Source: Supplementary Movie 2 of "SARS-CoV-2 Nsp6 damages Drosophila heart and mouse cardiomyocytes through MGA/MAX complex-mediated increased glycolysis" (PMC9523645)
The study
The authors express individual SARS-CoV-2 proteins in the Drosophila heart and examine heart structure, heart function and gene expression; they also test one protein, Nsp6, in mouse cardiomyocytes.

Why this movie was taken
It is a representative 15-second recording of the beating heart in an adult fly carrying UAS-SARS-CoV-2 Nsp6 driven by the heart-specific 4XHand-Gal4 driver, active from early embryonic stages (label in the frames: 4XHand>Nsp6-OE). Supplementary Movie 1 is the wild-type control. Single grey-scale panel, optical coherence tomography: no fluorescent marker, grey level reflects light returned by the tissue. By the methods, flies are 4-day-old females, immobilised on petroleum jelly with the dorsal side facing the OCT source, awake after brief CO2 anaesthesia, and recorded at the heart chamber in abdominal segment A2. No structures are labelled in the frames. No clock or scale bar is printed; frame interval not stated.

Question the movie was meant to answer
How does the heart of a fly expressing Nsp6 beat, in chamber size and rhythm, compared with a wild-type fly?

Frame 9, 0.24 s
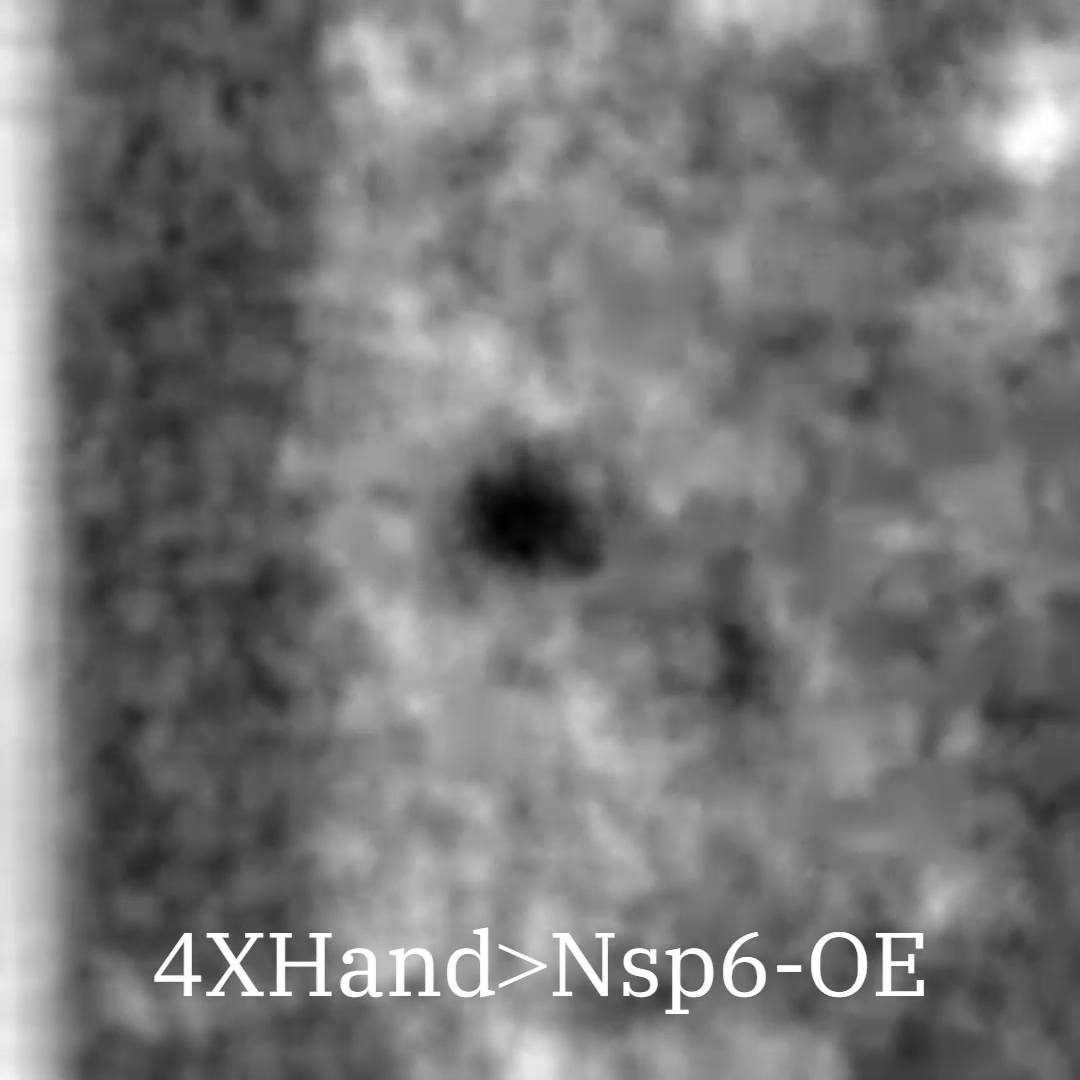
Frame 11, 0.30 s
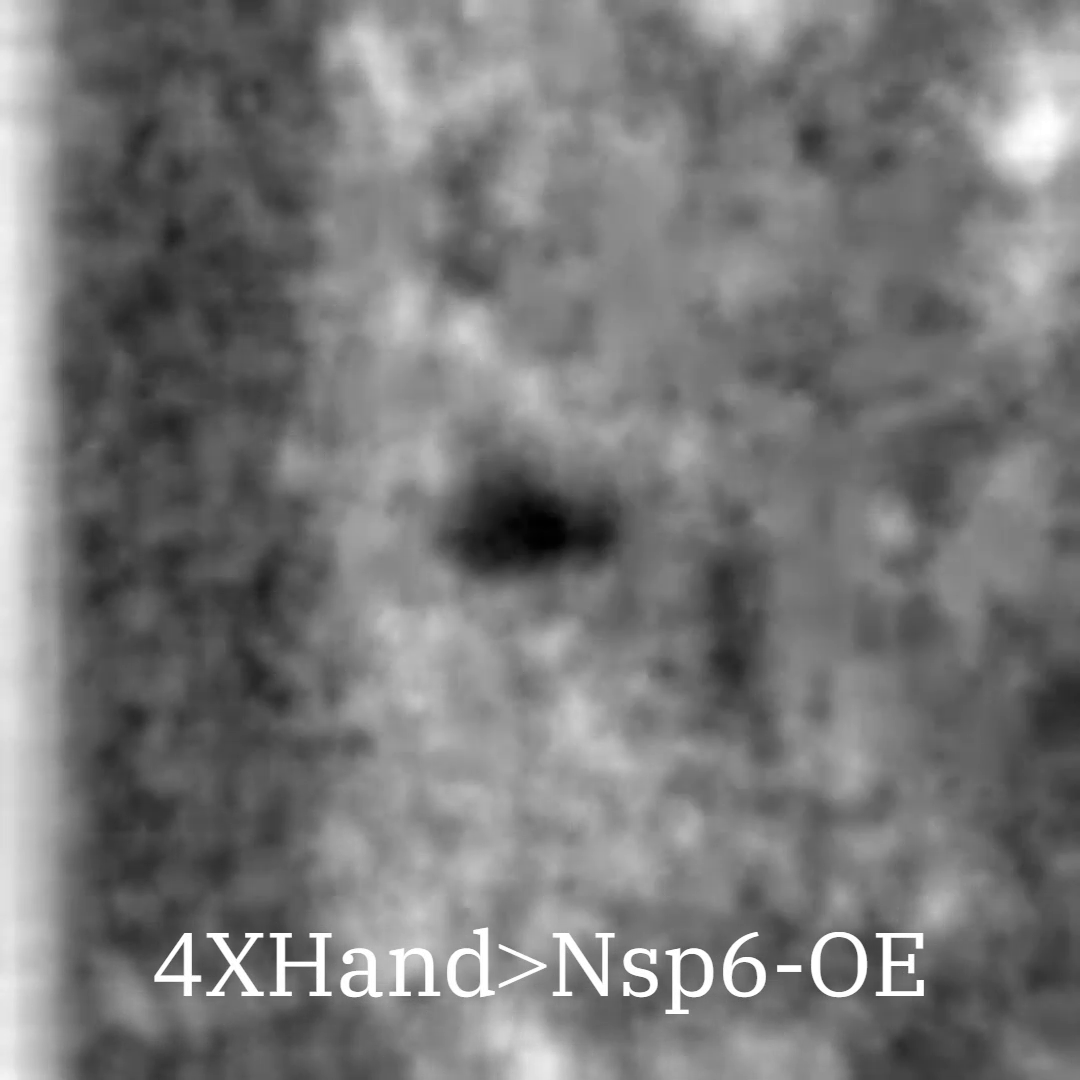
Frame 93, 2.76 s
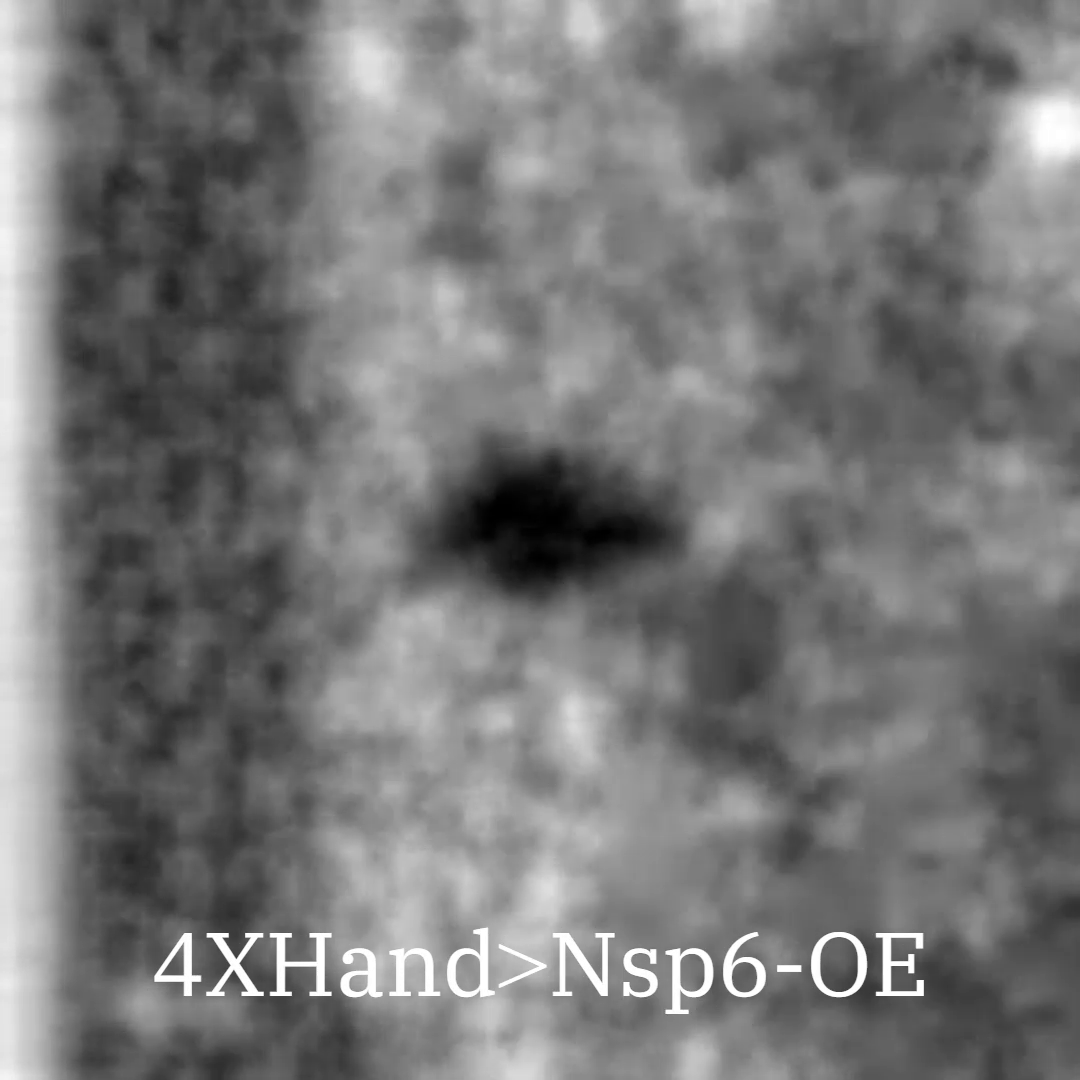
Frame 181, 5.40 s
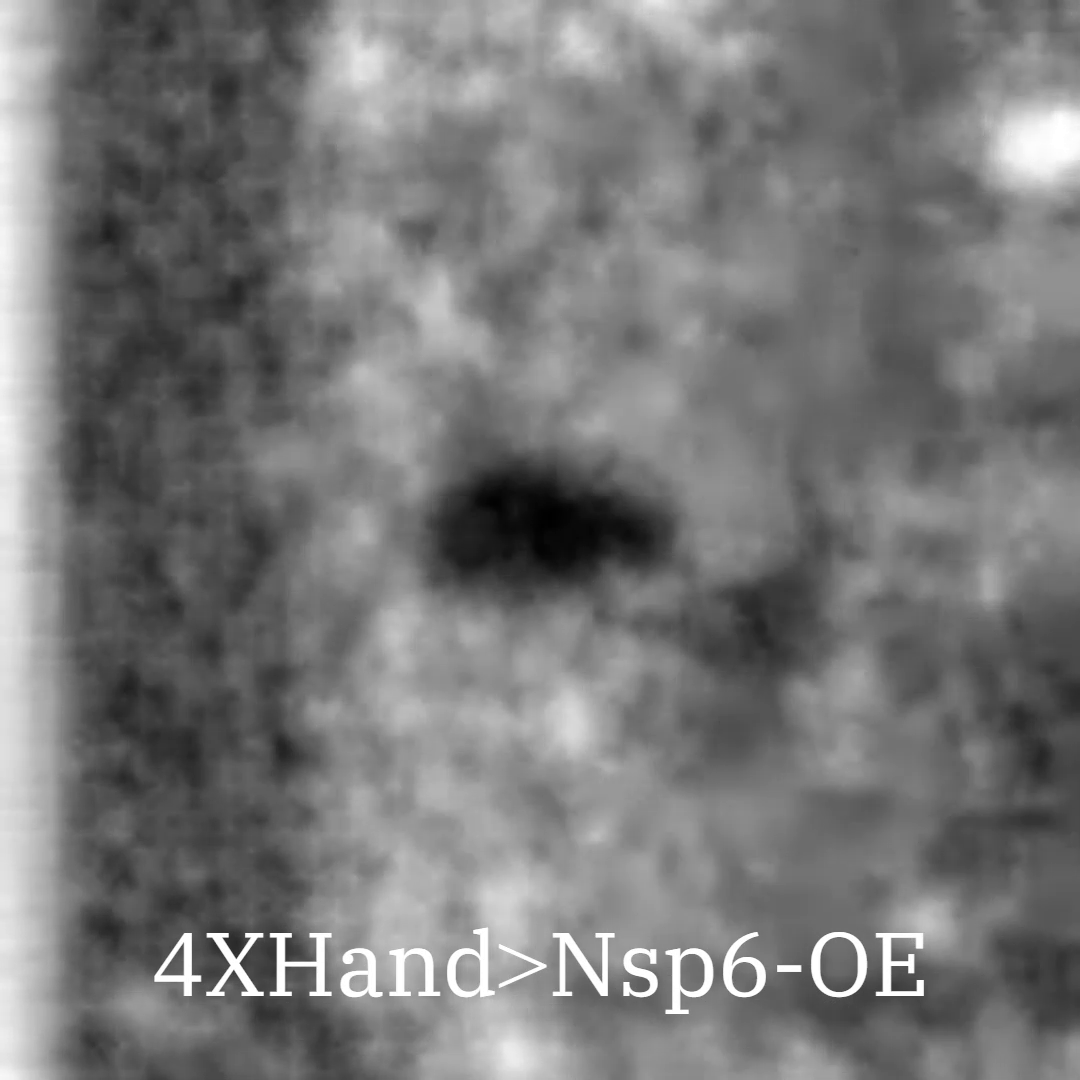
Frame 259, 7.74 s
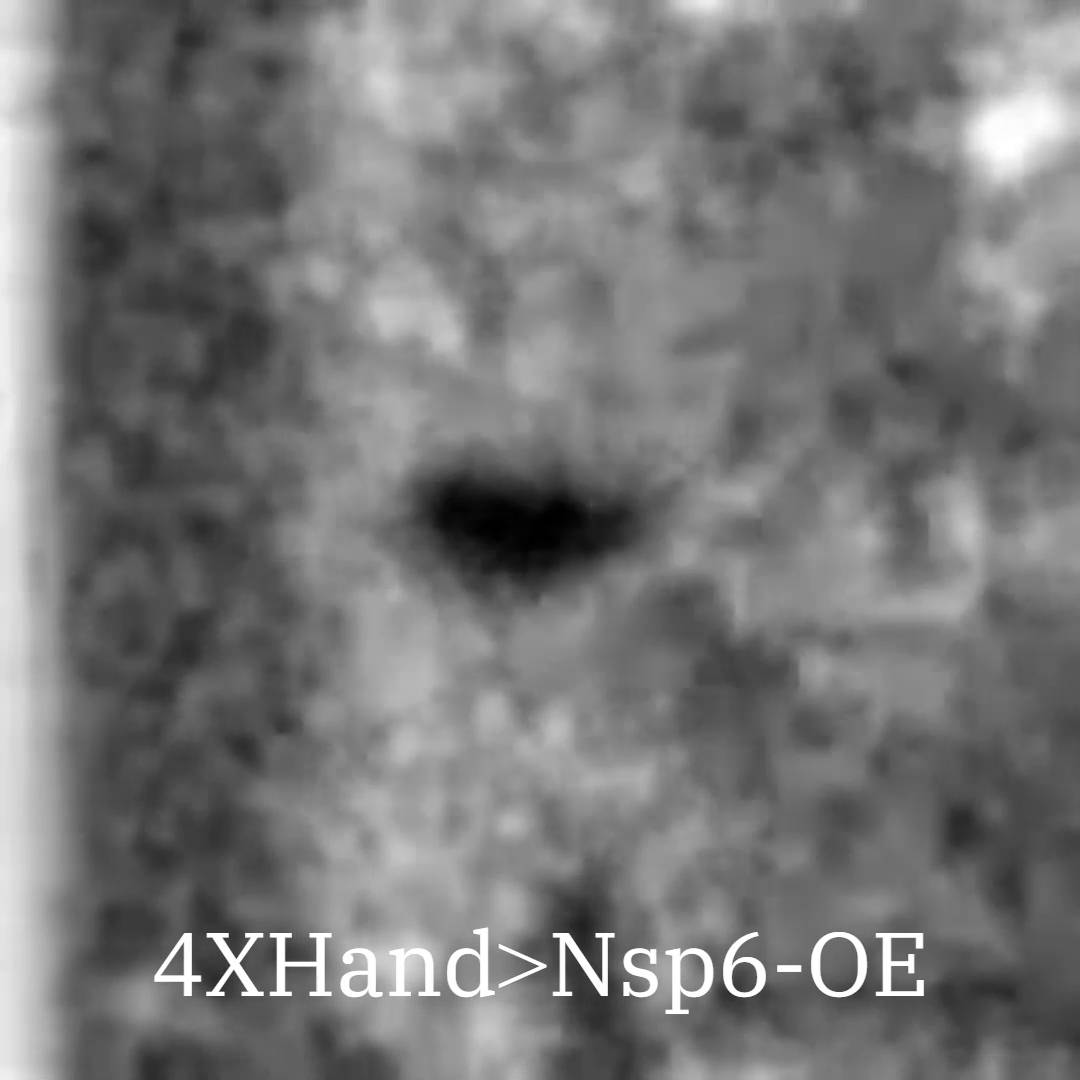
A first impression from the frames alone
The lumen passes through two different shapes on the way to closure: a short rounded pocket or a long thin slit. Seen: in the first beat the lumen loses depth (the axis running inward from the cuticle) before most of its width, giving a rounded pocket at 0.24 s; 2.13 and 12.84 s also look compact. Other partly closed lumens are long and thin (7.26, 11.55, 12.42 s), and the beat near 7.7 s narrowed before it shortened. Inference: side-to-side narrowing and shortening in depth may be separable parts of the squeeze, driven by different parts of the wall or different tethers, with their order changing between beats. Fly hearts are known to reverse beat direction, so the order could mark whether the wave arrives from the front or the rear. The weak beat at 11.55 s looks as if narrowing occurred but shortening in depth largely failed.

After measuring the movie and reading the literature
Fly heart squeezes differently for five seconds
In one 15-second recording of one fly heart carrying a viral protein, most beats in a middle stretch of about 5 to 6 seconds close by narrowing into a slit and most beats before and after keep a rounder outline; whether this is a true switch, slow drift or a change in beat direction cannot be told from this movie.

The adult fly heart is a tube under the back, seen here in transverse section. The first reader saw closing lumens that were sometimes round and sometimes slit-like, and proposed that narrowing and loss of depth are separable and might report beat direction.

Two things limit any answer. Wave direction cannot be tested in a single section, and the best-looking result only partly survives a test against slow drift: wandering series with the same beat-to-beat correlation give a block as marked with p=0.01-0.32, depending on measure and null.

Measured in every frame, the observation is half right. Frame 9 is a true rounded pocket, but two of three named slits are refilling frames, and the 7.7 s example is filling. Shapes form one continuum, and 17 of 47 loop directions depend on outline threshold.

Taken in sequence, the beats are more orderly. Contractions were slit-like in 18 of 20 beats starting at frames 177-368, against 5 of 27 outside, at matched area; the window was chosen from the data. Refilling shape did not differ. A phase measure that needs no outline shows the deep end of the lumen closing later than the sides in 17 of 20 against 10 of 27 beats, by about 0.04 cycle when pooled, with first and last stretches alike. Loops are less consistent: 13 of 20. Middle beats are faster on average, but the difference remains after period is regressed out. So the two axes of the squeeze are partly separable, and their relative timing changes over seconds in this heart.

Adult flies are known to have periods of retrograde flow, and a reversal bout would fit the return, rate change and shift in a deeper structure. But the edges differ between measures, and a second tissue marker shifts at another time. Drift of the section is a serious rival: tissue moves throughout, abruptly near frames 165 and 400. Against it, contraction timing returns to the first pattern while the tissue keeps diverging. A change in drive without reversal is also open.

The wild-type movie shows no such change in its scorable windows (0 of 1), but has few frames per beat and loses the lumen for seconds. No Nsp6 effect can be claimed.

The paper reports diameters and beat counts, and its strips are 2 s, one-axis. I found no print report of the width-depth order, but the primary reversal papers were not read. Imaging two segments together would decide.

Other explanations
1. Slow drift of the section or body movement (about 35%). For: tissue drifts throughout, with abrupt changes near frames 165 and 400; slowly wandering surrogates often give such a block. Against: tissue in the last stretch resembles the first less (r=0.60) than the middle does (0.71), yet timing returns to the first pattern; no linear trend in shape (rho -0.05); filling shape unchanged.
2. Rate or neural-drive change without reversal (about 30%). For: shape correlates with period, rho about -0.4. Against rate alone: effect survives removal of period.
3. Speckle, threshold and compression (about 5% as the whole account). Explain much single-frame scatter: residual frame-to-frame autocorrelation only 0.15-0.25. Do not explain agreement with the threshold-free phase.
4. Wall parts or tethers alternating beat by beat (first reader): low as stated; changes run in blocks, and no tether is visible.
5. Nsp6 effect: untestable, one fly per genotype.

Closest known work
Nearest opened: PMC11925464 (matched passages) states that valves in adult Drosophila permit periodically occurring retrograde flow, citing Wasserthal 2007 and Slama 2010. Same: flies have alternating modes. Left as new: a stretch-wise change in the contraction outline of the lumen in a transverse section.
PMC3003684 (matched passages): larval OCT, peristalsis interspersed with shortening or twitching periods, suggested as retrograde interference; longitudinal view, larva.
PMC2944847 (matched passages): mosquito; cites Dulcis and Levine 2005 and Dulcis et al. 2005 for CCAP and glutamate control of anterograde and retrograde fly beats.
PMC10710430 (matched passages): adult cross-section OCM segmentation, area and rate; no matched passage on reversal or shape path. PMC6447591 (matched passages): OCT chamber segmentation for beat counting. PMC8623483: no match for reversal terms. PMC6121077, PMC13542457: abstract openings only.
The primary fly reversal papers were not read, so their rates and bout lengths were not compared.

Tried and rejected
Two discrete shapes: rejected. Loop direction of a single beat as classifier: rejected, 17 of 47 beats not threshold-stable. 7.7 s as narrowing first: rejected, it is filling. Filling shape as bout marker: no beat autocorrelation (p about 0.3-0.4) and no difference (p=0.68). Top wall phase: no difference (p=0.30); dorsal end phase: not significant (p=0.08; both). Bottom wall leads slightly (0.025 cycle, p=0.008). Side-dark arm as direction marker: window disagrees. Drift-robust nulls: mostly did not exclude slow wander. Shuffled-beat scan p values in checks allow for window choice but assume independent beats. The bout window used for the counts was chosen from the same data. Control episode of closure or out-of-plane motion: noticed, not pursued.

